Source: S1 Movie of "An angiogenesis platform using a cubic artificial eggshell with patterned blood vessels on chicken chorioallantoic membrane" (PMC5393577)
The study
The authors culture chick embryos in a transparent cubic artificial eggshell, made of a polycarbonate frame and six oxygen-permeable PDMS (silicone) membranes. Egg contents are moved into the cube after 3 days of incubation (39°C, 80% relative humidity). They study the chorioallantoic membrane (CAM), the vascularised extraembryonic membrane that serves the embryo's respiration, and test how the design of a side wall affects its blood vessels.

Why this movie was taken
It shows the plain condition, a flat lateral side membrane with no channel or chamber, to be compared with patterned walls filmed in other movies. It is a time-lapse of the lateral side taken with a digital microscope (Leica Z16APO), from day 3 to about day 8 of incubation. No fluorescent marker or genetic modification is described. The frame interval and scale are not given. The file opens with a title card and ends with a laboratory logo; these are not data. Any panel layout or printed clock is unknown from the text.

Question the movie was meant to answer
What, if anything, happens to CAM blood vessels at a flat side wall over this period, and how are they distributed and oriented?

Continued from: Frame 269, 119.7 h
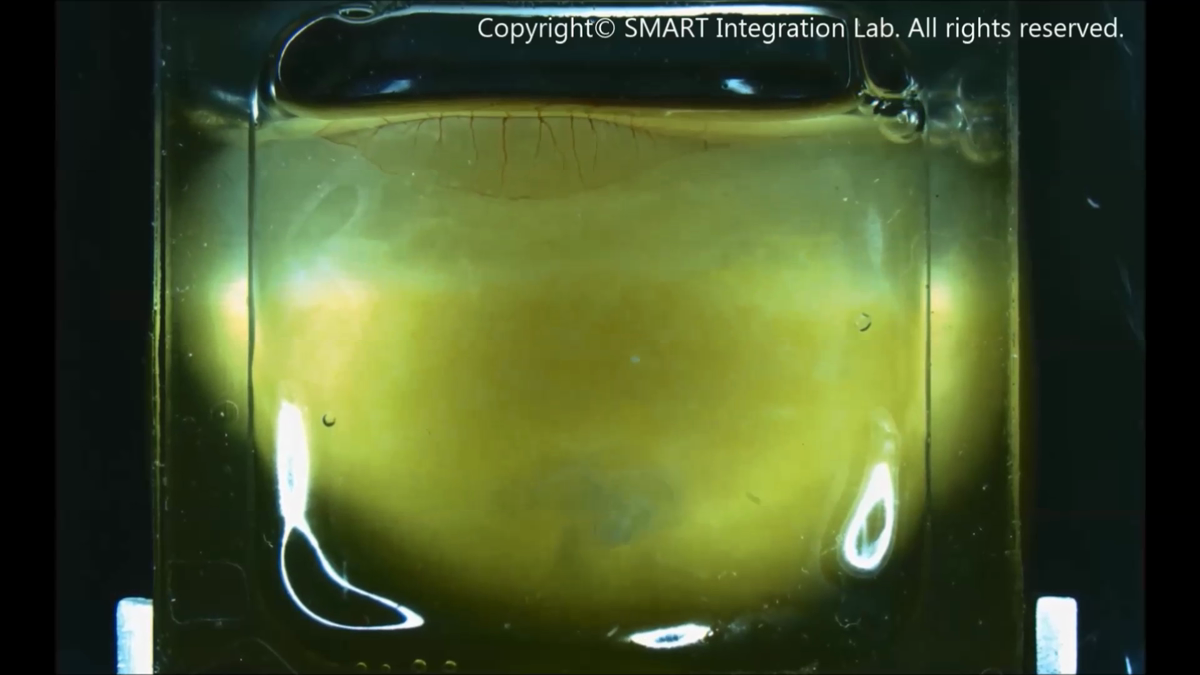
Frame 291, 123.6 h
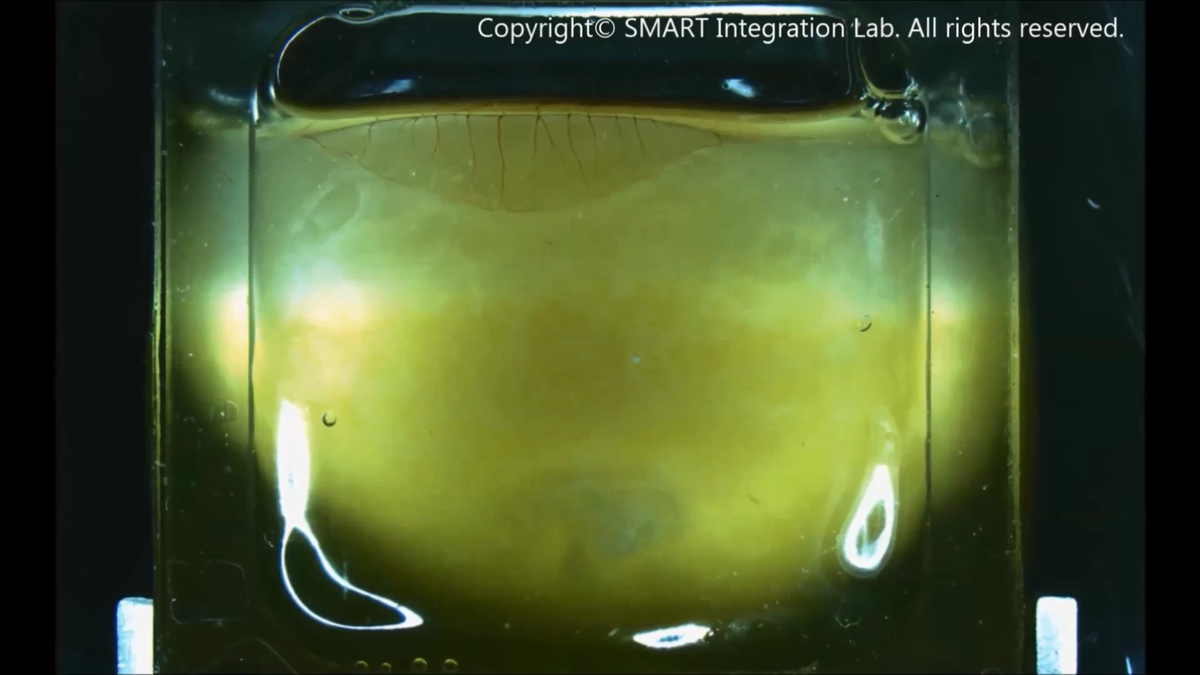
The vascular sheet pauses over the yolk facing the flat wall and then starts down again, bringing its blood supply with it. Its margin holds almost level for most of the interval and descends only near the end, while the parallel branches keep nearly constant spacing and the longest still reaches the bordering vessel. With no obvious burst of new branches, this looks like extension of a perfused network, not sprouting triggered by the wall. In other yolk sac studies, marginal growth is accompanied by vessel remodelling as blood flow increases, but flow cannot be resolved here.

The continuous thin vessel along the edge further supports the terminal sinus reading over an early CAM. The pale corner strands stay almost in place as the sheet nears them. If they lie on the yolk surface, that favours tissue growth over sliding of the whole surface; if they are albumen, it says little.

The pale layer's lower border settles slightly again, consistent with continuing subembryonic fluid accumulation.

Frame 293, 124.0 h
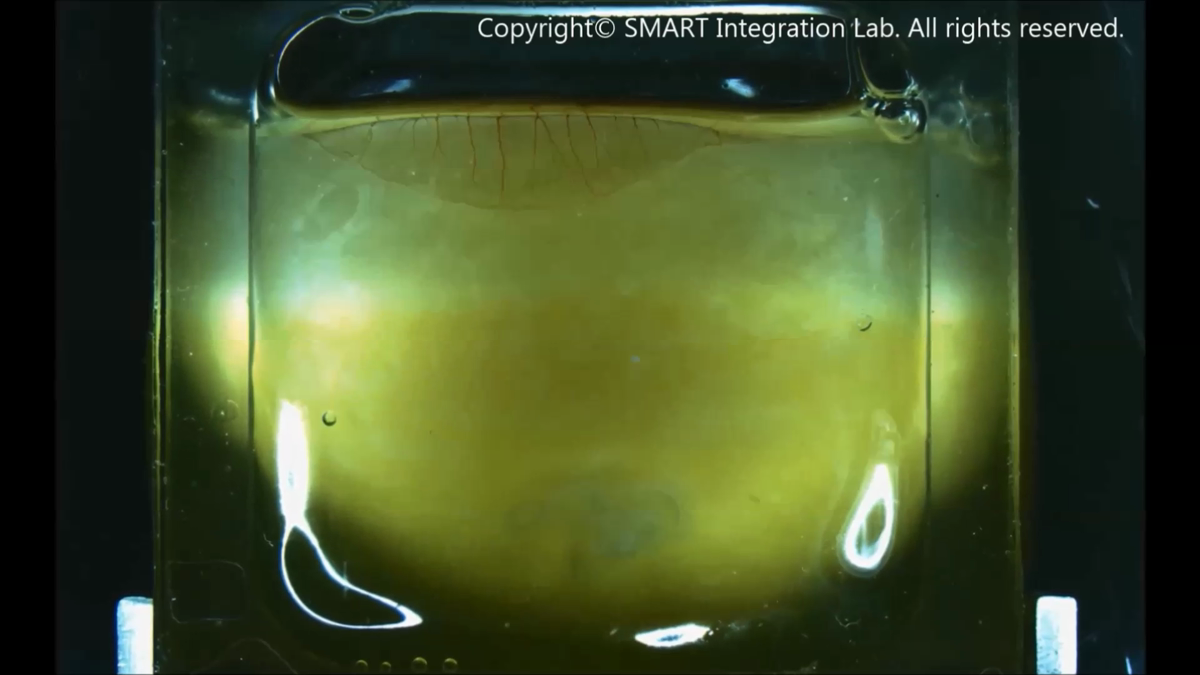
The vascular sheet makes no clear net advance over the yolk in this short interval, but it does not hold still. Its lower margin sits very slightly higher, while a branch to one side of the longest vessel slants outward and its blood-filled part ends nearer the edge. The longest vessel, in contrast, is no longer traceable all the way to the margin. Growth should not reverse, so small shifts of the sheet, changes in filling of its thin distal vessels, or both are more likely. In normal embryos of this age, body and amnion movements can rock the yolk sac, but no embryo is visible here to test that.

This qualifies my last note: contact between the longest branch and the bordering vessel is not a stable clue to the terminal sinus, although the continuous arc still favours it. The fading of the pale corner strands and sharpening of the fluid layer's border accompany changed lighting, so neither shows further fluid accumulation.

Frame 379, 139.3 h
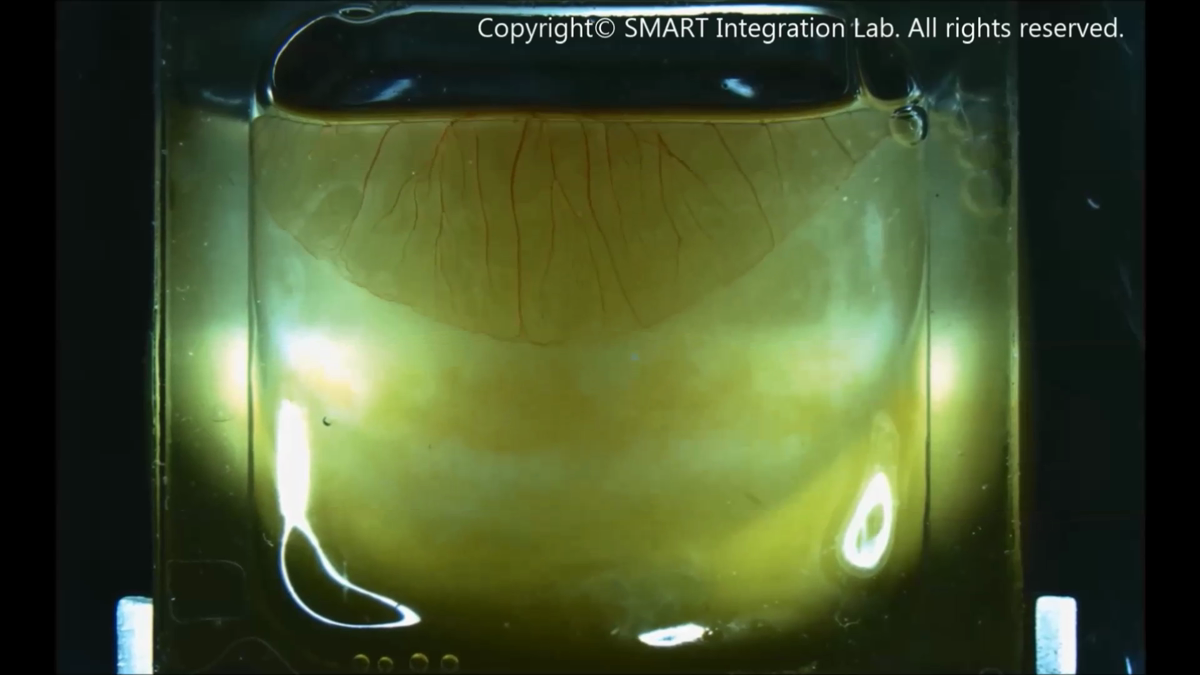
The vascular sheet now colonises the upper side of the yolk rapidly, its margin descending at roughly two to three times its earlier rate per frame, with small brief reversals, and spreading across nearly the whole width of the wall. The last interval's retreat was therefore only a brief fluctuation. In other chick work, migrating mesodermal cells near the terminal sinus drive this spread [PMC11785533]; such cells are not resolved here. The main vessels lengthen with the margin and look darker and broader, suggesting more blood filling and probably flow-driven remodelling, though flow itself is not visible. Several now fork, and the lateral ones fan outward, as expected of a network spreading radially from the embryo above, not aligning to the wall.

The continuous edge vessel remains, still favouring yolk sac over CAM. The margin and vessels pass a pale oval patch near the upper corner without carrying it along. It probably lies in the albumen or on the wall, outside the sheet, so it cannot separate growth from sliding. In the later part of the interval central forks descend about a third as far as the margin, so both probably contribute.

Below the sheet, the single fluid border breaks into pale and dense bands. Watery fluid is probably mixing with yolk, so simple layering no longer describes it.

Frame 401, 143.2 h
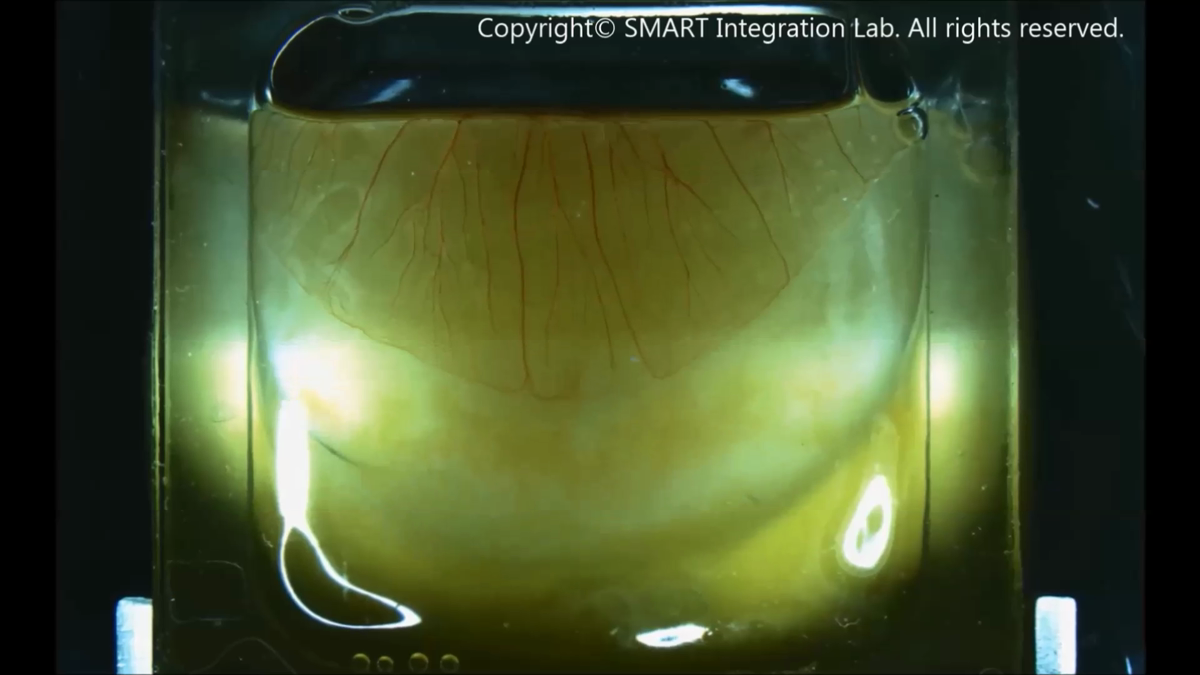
The perfused sheet keeps extending down the yolk, carrying its marginal vessel ahead of the larger branches. Forks of the main trunks descend about half as far as the margin or somewhat more, while the distal ends lengthen to make up the rest. Existing tissue therefore slides or stretches downward as new length is added near the edge, and both contribute substantially. Central and lateral trunks now reach the edge, where it is slightly angled. These junctions support the terminal sinus reading over CAM, and the radial fan still shows no sign of guidance by the flat wall.

On one flank the sheet becomes puckered with pale folds, and a vessel bends there, while the oval patch above stays nearly in place. Local adhesion or uneven tension probably distorts the tissue as it spreads.

Below the sheet, the pale band curves more clearly, and a dark line lengthens along the lower flank of the yolk. It starts where a small droplet at the wall shrinks away, which favours a border of contact between yolk and wall. A membrane fold or an avascular blastoderm edge remains possible; the line is bloodless and cannot be called a vessel.

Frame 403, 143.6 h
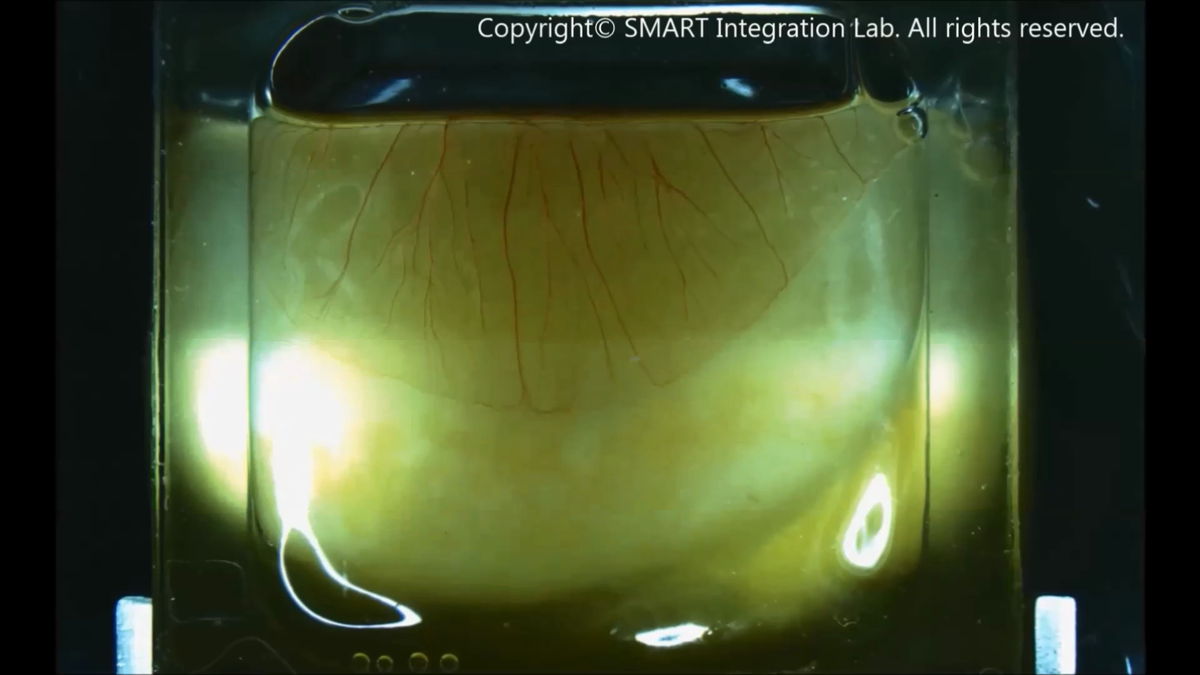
The vascular sheet mostly shifts and relaxes over this short interval, with only a little net descent that could be growth or sliding. Its main trunks move sideways together, toward the puckered flank, and their forks shift with them, keeping much the same pattern. Such coordinated displacement is too fast and too shared among vessels to be sprouting, so the yolk and its membrane probably resettled, perhaps as adhesion to the wall gave way. The lighting beside the puckered flank brightens in the same step, so a pause in the recording or a disturbance of the egg is an equally good explanation.

The puckered flank fits release of tension: its vessel, bent before, now runs straighter and further down, and the folds have softened. The tissue there had therefore been held back by local tension, at least in part. The pale oval patch barely moves as the vessels slide past, which again places it outside the sheet.

Below, the dark flank line has gone and the curved pale band has become diffuse. Brighter glare may hide some of the line, but a fold or temporary contact border now fits better than a blastoderm edge.

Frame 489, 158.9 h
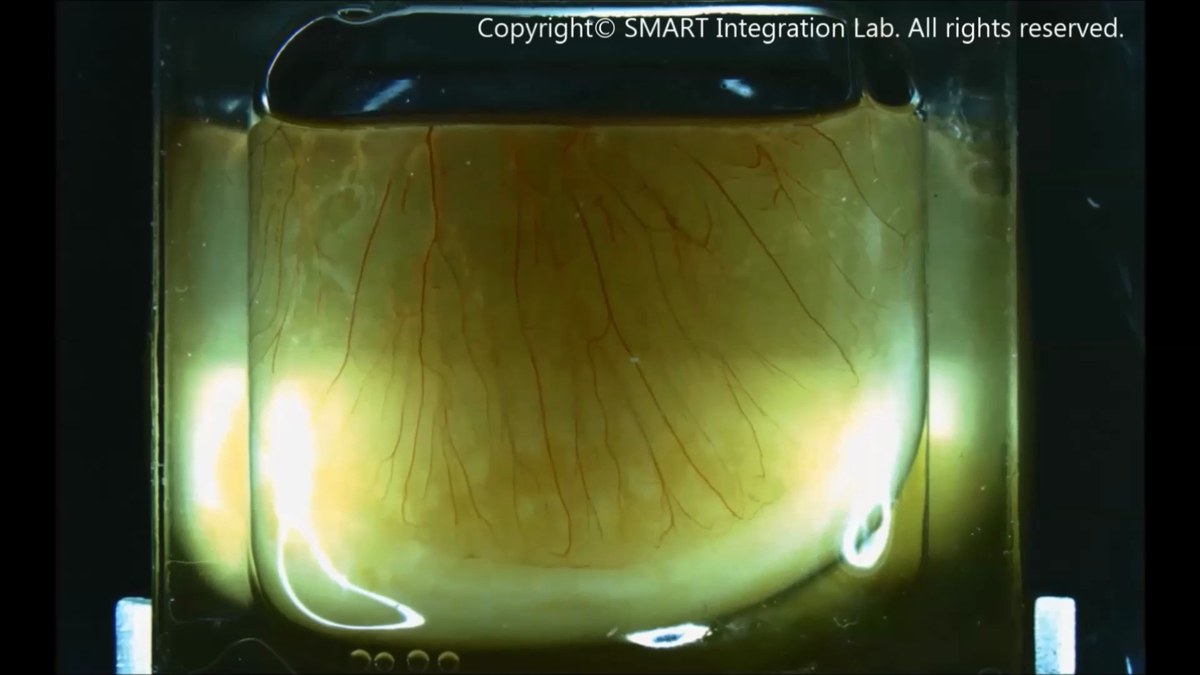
The yolk sac's vascular sheet now covers most of the yolk facing the flat wall, but it does not descend smoothly. Its margin and lower branches repeatedly swing down and partly back up between successive images, by up to about an eighth of the whole interval's advance, while the wall stays still. The upper trunks swing less. Growth cannot reverse like this, so the embryo, amnion or yolk probably rocks the loose lower sheet; the mover is not visible.

Beneath this rocking, net descent is sustained. Forks also move down, but only about a quarter to a half as far as the margin, so tissue slides or stretches while new vascular tissue probably forms distally. The yolk sags and fills the lower corners, which may help pull the sheet down.

Trunks lengthen into a fan of finer, often forked ends, still radial with no sign of guidance by the wall. The marginal vessel fades to a faint trace just beyond them. In normal yolk sacs the terminal sinus loses prominence as circulation matures; thinner filling or glare could also explain it.

Near the top, central trunks blur and some lateral vessels kink or hook. Local folding or retreat from the wall is likely; overlying CAM is possible, but no separate membrane edge is visible.

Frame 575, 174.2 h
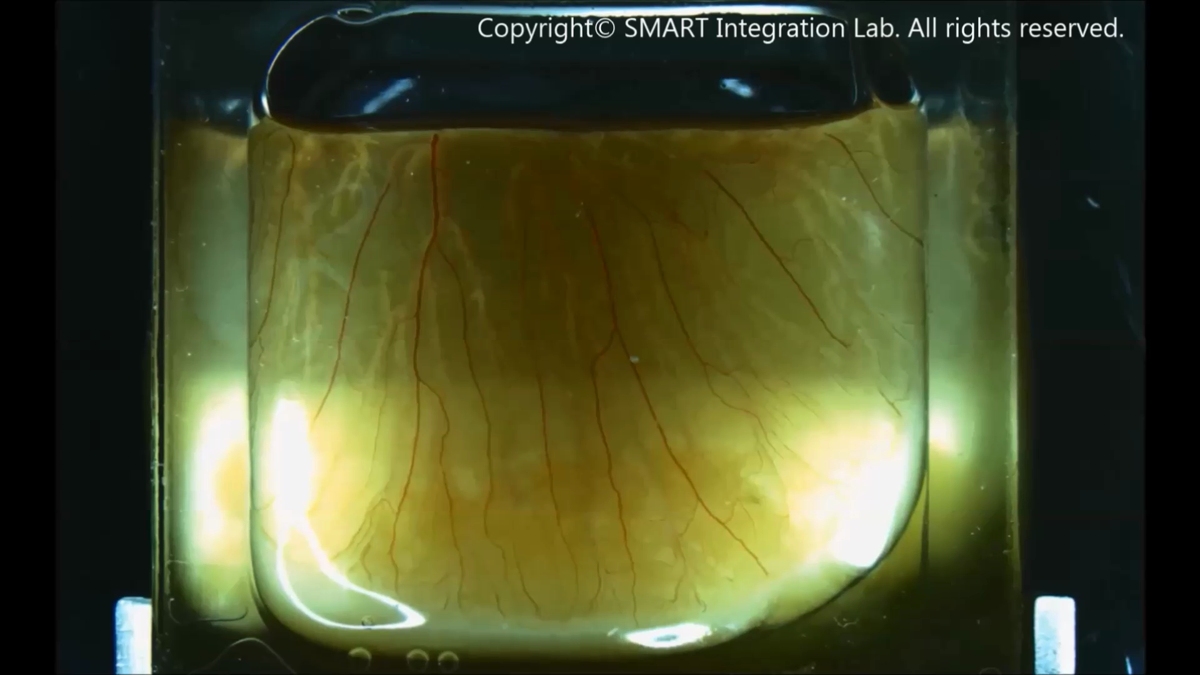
The yolk sac's vascular sheet has nearly reached the lowest yolk facing the flat wall. Its margin slows to about a third of its former rate per frame as the pale vessel-free band beneath it closes, and its rocking dies away, as if the lower tissue were becoming confined or held. The upper forks of the main trunks hardly move while their distal branches extend much further, so distal growth or stretching now explains more than sliding of the whole sheet. The trunks remain radial, with no sign of guidance by the wall.

The visible network also becomes simpler above. A few trunks stay prominent, while fine neighbours, the upper central courses and the hooked lateral vessels fade, mostly late. Flow-driven pruning is known in yolk sacs, but flow is unseen here; poorer filling, or tissue moving deeper or being covered, could also hide vessels. One lateral trunk's visible end even shortens, which needn't mean regression.

Pale, bloodless streaks spread between the upper vessels. Similar branched bands run beside vessels in the patterned-wall embryo, so folds of the yolk sac are likelier than albumen strands. The blurred upper centre could lie behind an arriving CAM, but no allantoic edge or second vessel layer is visible.

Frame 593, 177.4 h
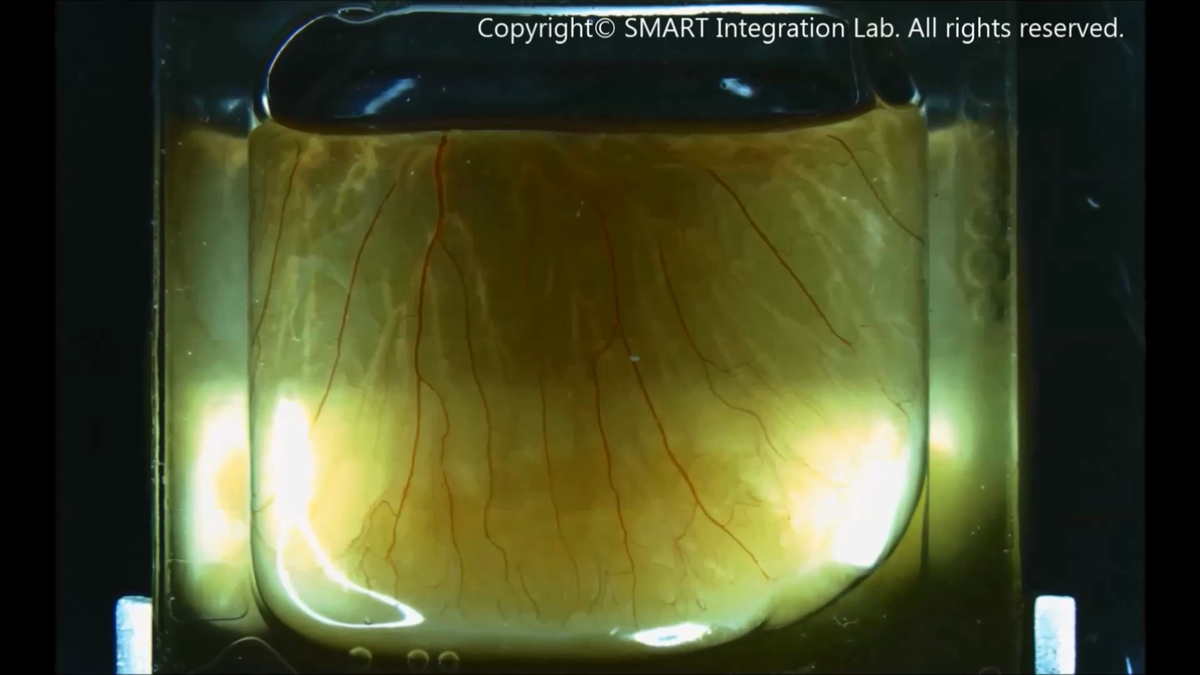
The yolk sac's vascular sheet has nearly stopped advancing over this short interval and mainly deforms. The upper courses of the central trunks and of the most prominent trunk shift sideways together, while their lower ends stay almost in place near the lowest yolk. A shared shift that shrinks downward is tissue being pulled or tilted from above, not vessels growing, and suggests that the lower sheet is held by the yolk's contact with the wall. Movements of the embryo or amnion, or an expanding allantois, could provide the pull, but none is visible.

The trunks keep their radial forks, and the lateral trunk whose visible end shortened earlier now holds its length, so there is no sign of continued regression. Some fine neighbours remain faint or lost, which still fits poorer filling or deeper tissue as well as pruning.

The bloodless round outlines appearing beside the yolk are probably bubbles or droplets. No separate CAM edge or second vessel layer has appeared.

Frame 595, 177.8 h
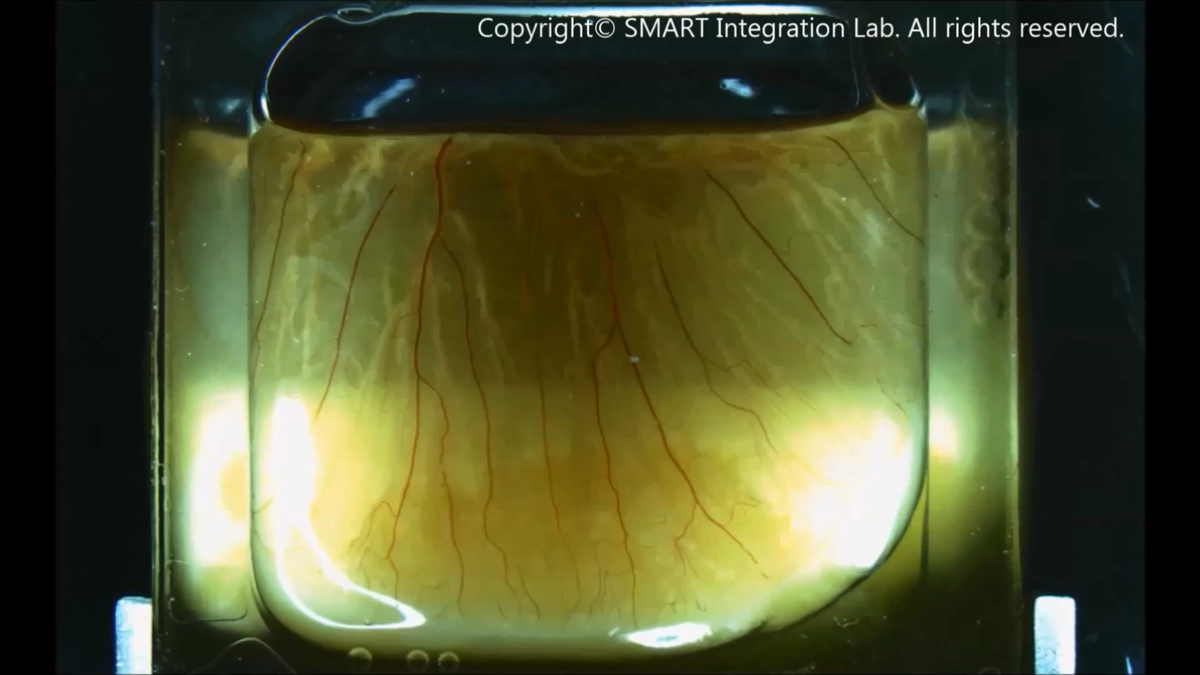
The yolk sac's vascular sheet barely changes over this short interval and shows no clear advance. The forks of the main trunks stay almost in place, as do the looping side branches near the lowest yolk, which supports the idea that the lower sheet is held by contact with the wall. Only the uppermost courses shift slightly, on the two sides partly toward each other. That small movement is more like slackening or folding above than growth, and it is close to the usual variation between frames.

A lower branch beside the glare is traceable over a shorter length, but the glare has brightened there, so this is weak evidence for lost perfusion or regression. The pale, bloodless streaks between the upper vessels are a little clearer, still probably folds or albumen strands, though lighting may contribute. The trunks keep their radial pattern, and no separate CAM edge or second vessel layer is visible.

